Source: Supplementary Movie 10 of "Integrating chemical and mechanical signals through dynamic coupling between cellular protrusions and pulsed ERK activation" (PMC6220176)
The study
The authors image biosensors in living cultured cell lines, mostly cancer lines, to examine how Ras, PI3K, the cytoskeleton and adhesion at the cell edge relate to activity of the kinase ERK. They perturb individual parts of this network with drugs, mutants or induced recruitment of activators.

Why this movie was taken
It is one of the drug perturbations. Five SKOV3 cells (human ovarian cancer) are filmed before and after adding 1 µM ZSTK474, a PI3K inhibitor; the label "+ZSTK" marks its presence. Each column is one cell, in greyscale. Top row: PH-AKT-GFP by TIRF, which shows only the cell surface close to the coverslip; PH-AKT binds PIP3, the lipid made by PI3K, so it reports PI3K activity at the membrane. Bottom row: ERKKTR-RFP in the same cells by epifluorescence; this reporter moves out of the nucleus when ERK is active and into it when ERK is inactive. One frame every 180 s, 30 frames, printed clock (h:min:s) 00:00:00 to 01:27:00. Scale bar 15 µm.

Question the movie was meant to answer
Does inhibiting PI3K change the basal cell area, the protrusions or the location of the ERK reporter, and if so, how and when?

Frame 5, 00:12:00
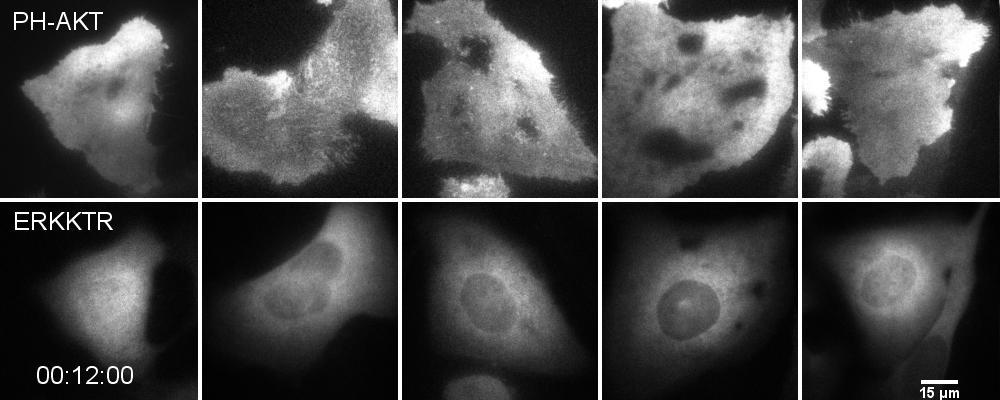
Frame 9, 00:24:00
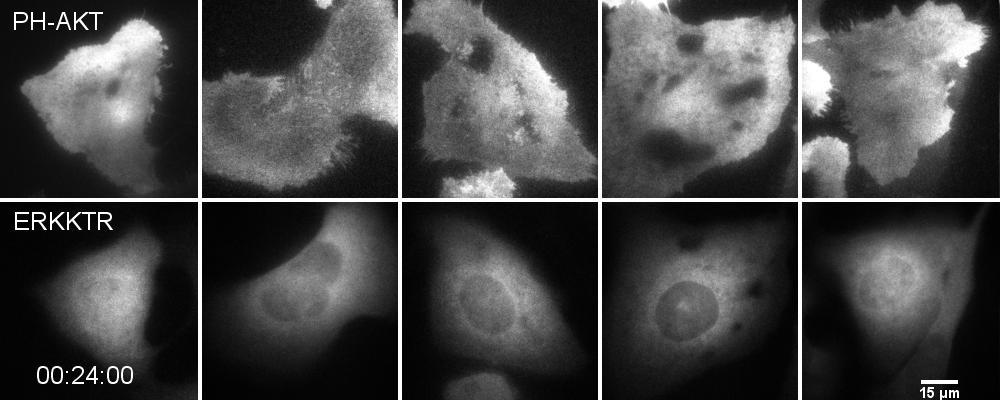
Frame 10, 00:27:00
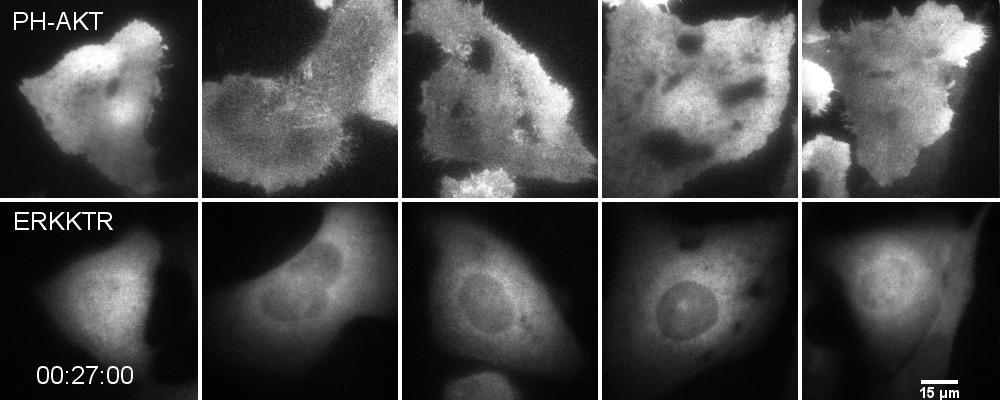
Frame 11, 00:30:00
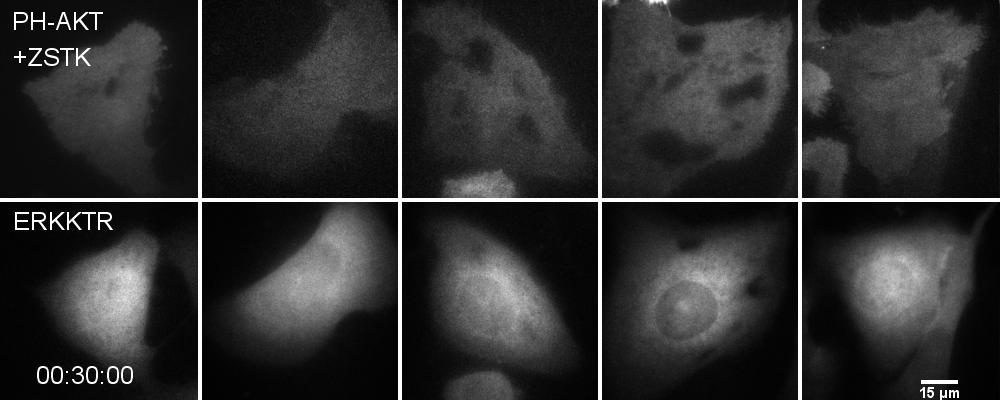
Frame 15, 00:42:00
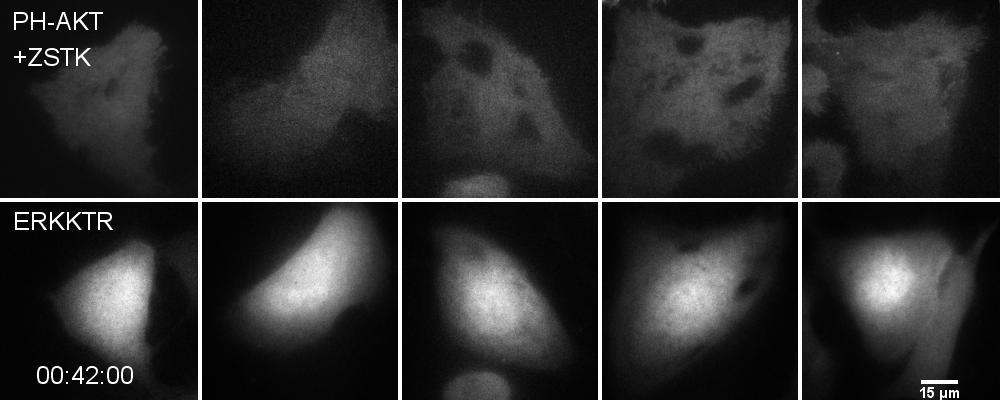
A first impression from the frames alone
PIP3-rich membrane appears in two separate ventral gaps before drug, and the filling is lost on PI3K inhibition. Seen: from about 00:18, bright PH-AKT patches appear in or along two separated gaps and partly fill them by 00:27. At 00:30 the patches are gone, and the gaps look dark and cleanly bounded through later frames. Established: in endothelial cells, transcellular openings are closed by actin-driven ventral protrusions. Inference: these cells may use PI3K-supported internal protrusions to heal gaps, so the drug would stop both outer lamellipodia and inner repair. The near-simultaneous start at two gaps also hints at a cell-wide rise in PI3K or Rac excitability, just before this cell extends its outer lobe.

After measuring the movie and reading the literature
Bright patches fill under-cell gaps until drug arrives
In one of five filmed cancer cells, membrane rich in the PI3K product PIP3 grew into two dark gaps on the cell's underside, and in the first frame after a PI3K inhibitor one gap was dark again almost to its old outline and the other only partly, although it is not shown whether the membrane itself withdrew.

What the movie lacks comes first. It has no membrane-only marker, no actin marker, no solvent control, and only one 3-min step across drug addition. So whether membrane withdrew, and whether actin or repair is involved, is untested.

What is seen: in 1 of 5 cells, two dark gaps under the cell partly fill with PIP3-reporter-bright material before drug. The lower gap falls from 499 px (82 µm2) at frame 2 to 201 px (33 µm2) at frame 10, the upper from 945 to 687 px. Two larger gaps in cell 4 stay flat over these frames, so a field-wide focus or gain change does not explain the filling. The first reader's timing needs correction: the lower patch starts by frames 3-4, and the upper half-fills about 9 min later, so a synchronous cell-wide trigger is not supported.

At frame 11, the first with ZSTK474, the lower gap returns to 513 px with nearly its old outline (overlap 0.74 with frame 2, 0.38 with frame 10). The upper reopens in only 37% of its filled pixels. The reversal is therefore near-complete in 1 of 2 gaps.

Did membrane leave, or only PIP3? Bright zones that stay attached mostly fall to about the interior level (1.76 to 0.96; 1.80 to 1.06), while the brightest inner patch falls to 0.72, and the outer lobe gained over the previous 9 min disappears in the same step. This favours withdrawal. Against it, that patch was selected for brightness, the unselected filled pixels fall less (0.97 to 0.63), attached zones vary (0.92 to 1.29), and the upper gap is intermediate. A thin raised sheet losing its reporter remains possible; the paper's actin-independent interior flashes keep that rival alive. After drug, some gaps shrink for a time as edges retract, so the data do not show that filling requires PI3K.

In Supplementary Movie 11 one gap fills from 329 to 0 px in 33 min without drug. Filling repeats in 1 of 4 movies opened; three had no comparable gap in the frames sampled.

The paper reports basal retraction on PI3K inhibition and plots it in Supp. Fig. 5b, but I found nothing on ventral gaps. The nearest paper opened concerns WAVE at closing holes in endothelial cells; ventral PIP3 patches with PI3K-dependent actin rings are known in fibroblasts. What remains is a new case of a known kind, from one cell. The decisive test is a membrane marker, LifeAct and PH-AKT at 5-10 s through drug and solvent addition.

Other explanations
1. PIP3-rich flash or ruffle/macropinocytic-like membrane at intermediate height in the gap; the drug removes the reporter and the membrane need not move (35%). For: interior PH-AKT flashes without Lyn change persist in latrunculin; a thin raised sheet would look dark once reporter leaves; patches are lumpy and ring-like; the upper gap's intermediate value. Against: attached bright areas mostly fall to about 1, not 0.7; the plotted flashes are about 10-20% changes, whereas the filled pixels nearly double (0.45-0.56 to 0.88-0.97).

2. Whole-underside lifting or adhesion change clears the patches indirectly (7%). For: basal area falls after drug. Against: the two larger cell 4 gaps barely change at frames 11-12.

3. Focus, gain or medium-addition artefact (3%). For: every panel changes at frame 11 and no solvent control exists. Against: filling precedes drug by more than 15 min, is local, and cell 4 gaps stay flat before drug. This rival could affect the reversal but not the filling.

4. Cell-wide rise in excitability starting both gaps together: not supported, about 9 min apart.

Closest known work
Nearest opened: PMC8185649. WAVE complex is enriched at closing transcellular holes in HUVEC, and it cites Arp2/3-driven closure. Same: lamellipodial machinery closes openings inside one cell. Differs: endothelial through-holes and WAVE marker; the search for PI3K/PIP3 returned no such passage. Left as new: PIP3-rich filling of ventral gaps in an ovarian cancer cell, and its loss at PI3K inhibitor addition (1 cell).

PMC12273633 (opened): ventral PIP3 patches in fibroblasts after PAK inhibition, with cortactin rings abolished by LY294002. Differs: patches travel on attached membrane, not gap filling.

PMC6220176 (source, opened): basal area retraction on PI3K inhibition.

PMC5490010 (abstract only): actomyosin cable at endothelial tunnels. PMC4029798 (abstract only): PI3K in Rac1-driven lamellipodial motility.

Recalled, not checked: Martinelli et al. 2013 on ventral lamellipodia healing endothelial micro-wounds. The id I tried was not available and searches did not return it, so whether it already tested PI3K is unknown.

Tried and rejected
Synchronous start at two gaps: rejected, about 9 min apart. Both gaps reopening cleanly: rejected, the upper does so in only 37% of filled pixels. Cell 4 gaps as further examples: no filling of the two larger gaps before drug; after drug some shrink for a time, during edge retraction. Epifluorescence as a through-hole test: ambiguous. Fixed-disc signal at the upper gap after about frame 18: unusable because the gap moves. Movies 2, 3, 9: no comparable gap in sampled frames.

